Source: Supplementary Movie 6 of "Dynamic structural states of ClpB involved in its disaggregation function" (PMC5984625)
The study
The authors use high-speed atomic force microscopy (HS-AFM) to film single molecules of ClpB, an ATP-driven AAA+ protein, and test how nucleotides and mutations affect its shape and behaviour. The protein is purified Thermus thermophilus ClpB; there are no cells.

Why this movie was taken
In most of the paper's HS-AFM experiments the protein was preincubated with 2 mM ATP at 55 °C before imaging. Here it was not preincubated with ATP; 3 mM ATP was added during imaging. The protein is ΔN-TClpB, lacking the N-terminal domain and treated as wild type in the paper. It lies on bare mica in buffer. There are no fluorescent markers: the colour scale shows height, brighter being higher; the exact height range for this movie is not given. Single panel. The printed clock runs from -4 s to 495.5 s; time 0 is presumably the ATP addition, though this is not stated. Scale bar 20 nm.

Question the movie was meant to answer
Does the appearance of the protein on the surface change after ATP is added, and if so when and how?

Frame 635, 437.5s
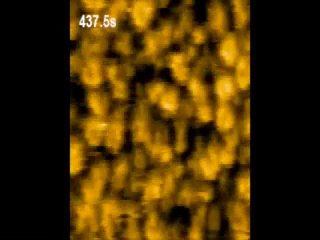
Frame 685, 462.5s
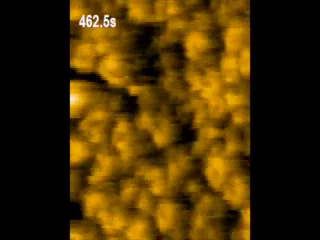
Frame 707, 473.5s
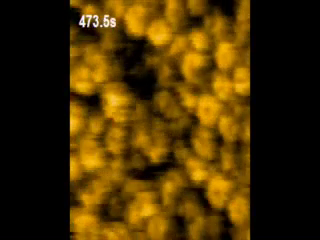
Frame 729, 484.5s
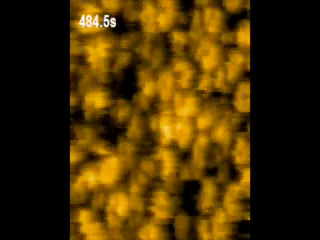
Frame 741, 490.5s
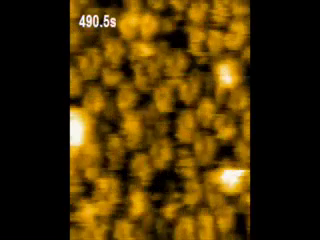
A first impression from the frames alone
Patches new to the scan hold more pored rings than the repeatedly scanned layer, so scanning may hold back or break ring assembly. Seen: clear pores remain at only a few sites in the layer followed to about 474-483 s, but the patches at 490.5 s and 495.5 s show many separate, similar-sized ovals with central dips. Landmarks change abruptly, and at 489.5 s along a scan line, so these are probably different areas. Inference: the tip may part weak subunit interfaces or sweep away intermediates, so ClpB on undisturbed mica could assemble sooner than the followed patch suggests. The earlier turnover and lack of steady rise would then be partly imposed by measurement. A sharper tip, different local density or a few more minutes of ATP could give the same contrast. The patch at 484.5 s is also new but less uniformly ring-like, which weakens the idea.

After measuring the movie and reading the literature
Sudden ring-rich patches follow unmarked cuts in time
The last few seconds of this one movie of the protein ClpB do show more rings, but the paper's own figure dates the same final image to 708 s and not 495 s, so the fresh patches cannot be compared with the scanned layer at equal time and the movie is no evidence that the scanning tip holds rings back.

ClpB subunits gather into rings when they bind ATP. Here ATP was added while the tip was scanning protein that had not met ATP before. The first reader saw few rings in the layer followed for minutes but many in new fields at the end, and asked whether the tip had held assembly back. The test this needs, scanned against unscanned areas at the same time after ATP, cannot be made from this movie.

The contrast is partly real. The scene changes abruptly after 483.5, 489.5 and 491.5 s on the printed clock, and the new fields match no earlier one reliably. An automatic count that misses many rings finds 1-2 per frame through most of the followed layer, 3.5 in its last ten seconds, 2.5 in the first new field, then 6.5 and 8.0. So only two of three new fields are richer, and the followed layer was gaining rings at its end. The late images are also sharper, and blurring them to match removes roughly two fifths to two thirds of the excess.

The strongest evidence is in the paper. Supplementary Figure 13 shows the same recording with its own times. Its 708 s panel is the movie's last frame, printed 495.5 s: rings and a bright particle coincide, and a map drawn from the panel picks that frame clearly. The 399 s and 464 s panels pick frames printed 383.5 and 448.5 s. The figure leads the movie by 15.5 s at both points but by 212.5 s at the end, so about 197 s are missing after 448.5 s. The film is continuous from there to 483.5 s; I infer that the loss lies at the scene changes. The 581 s panel matches no decoded frame, as this predicts.

The fields are therefore not compared at equal ATP times. Extra time is the likeliest main cause, and gradual ring formation is what the authors report, but that cause is inferred: how the missing time is shared among the jumps is unknown, and the first new field, though no earlier than the followed layer, is no richer. Sharpness and choice of field may add to it.

The authors cite this experiment to argue that tip effects are negligible. I found no unscanned control, and tips break protein contacts in another system, so a small effect stays possible. Rings formed beforehand are still seen after 24-38 s of faster scanning in three movies, which says little about fragile intermediates.

The useful residue is a caution: rates should not be read from this movie's printed clock.

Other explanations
1. Sharper tip or better feedback: about 12% as largest cause, likely contributor. For: matched blur removes about two fifths to two thirds of the excess. Against: no frame-wise link within 273 followed-layer frames (r=0.01).
2. Scanning holds back or breaks rings (the reader's idea): about 6% as largest cause. For: 2 of 3 late new patches are richer; tips can break biotin-streptavidin (PMC7496922). Against: 1 of 3 is not (2.5 against 3.5 one second earlier on the clock); the field that appears at 208-211 s also fails to match the earlier field and held only 1.7; the followed layer ends with more rings, not fewer, under continuous scanning. No time-matched test exists.
3. Local density or choice of field: about 7%. For: fields differ, and the last may have been chosen for good rings. Against, weakly: void fraction is similar (0.049-0.061 late, 0.049 followed). Cannot be separated from time.

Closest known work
PMC5984625 (source; opened): same experiment and same final field, dated 708 s, read as gradual ring formation; it gives the tip no role. PMC7496922 (opened in passages): nearest paper for the tip idea; HS-AFM disrupts streptavidin on DNA origami, monodentate yield falling to about 35% at 70 Hz (set point 0.7) or 65% (0.9); it varied scan settings, which this movie does not. PMC5684232 and PMC8376356: search openings only, not opened further. Left as new: only that this movie's clock disagrees with the figure's, a point about the record and not about biology.

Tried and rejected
Zoom change at the jump: ring size about the same. Sharpness as sole cause: not excluded as a large part. Overlap of new with earlier fields: no reliable match. Matching the 581 s panel: failed, while the other 4 panels matched; only odd frames were searched, but neighbours half a second away should still have scored. Tall ovals: probably a display stretch, since the figure panels are square and the movie image 4:3 tall. The elapsed times printed by my script in a check were wrong across the fade-out and are not used.

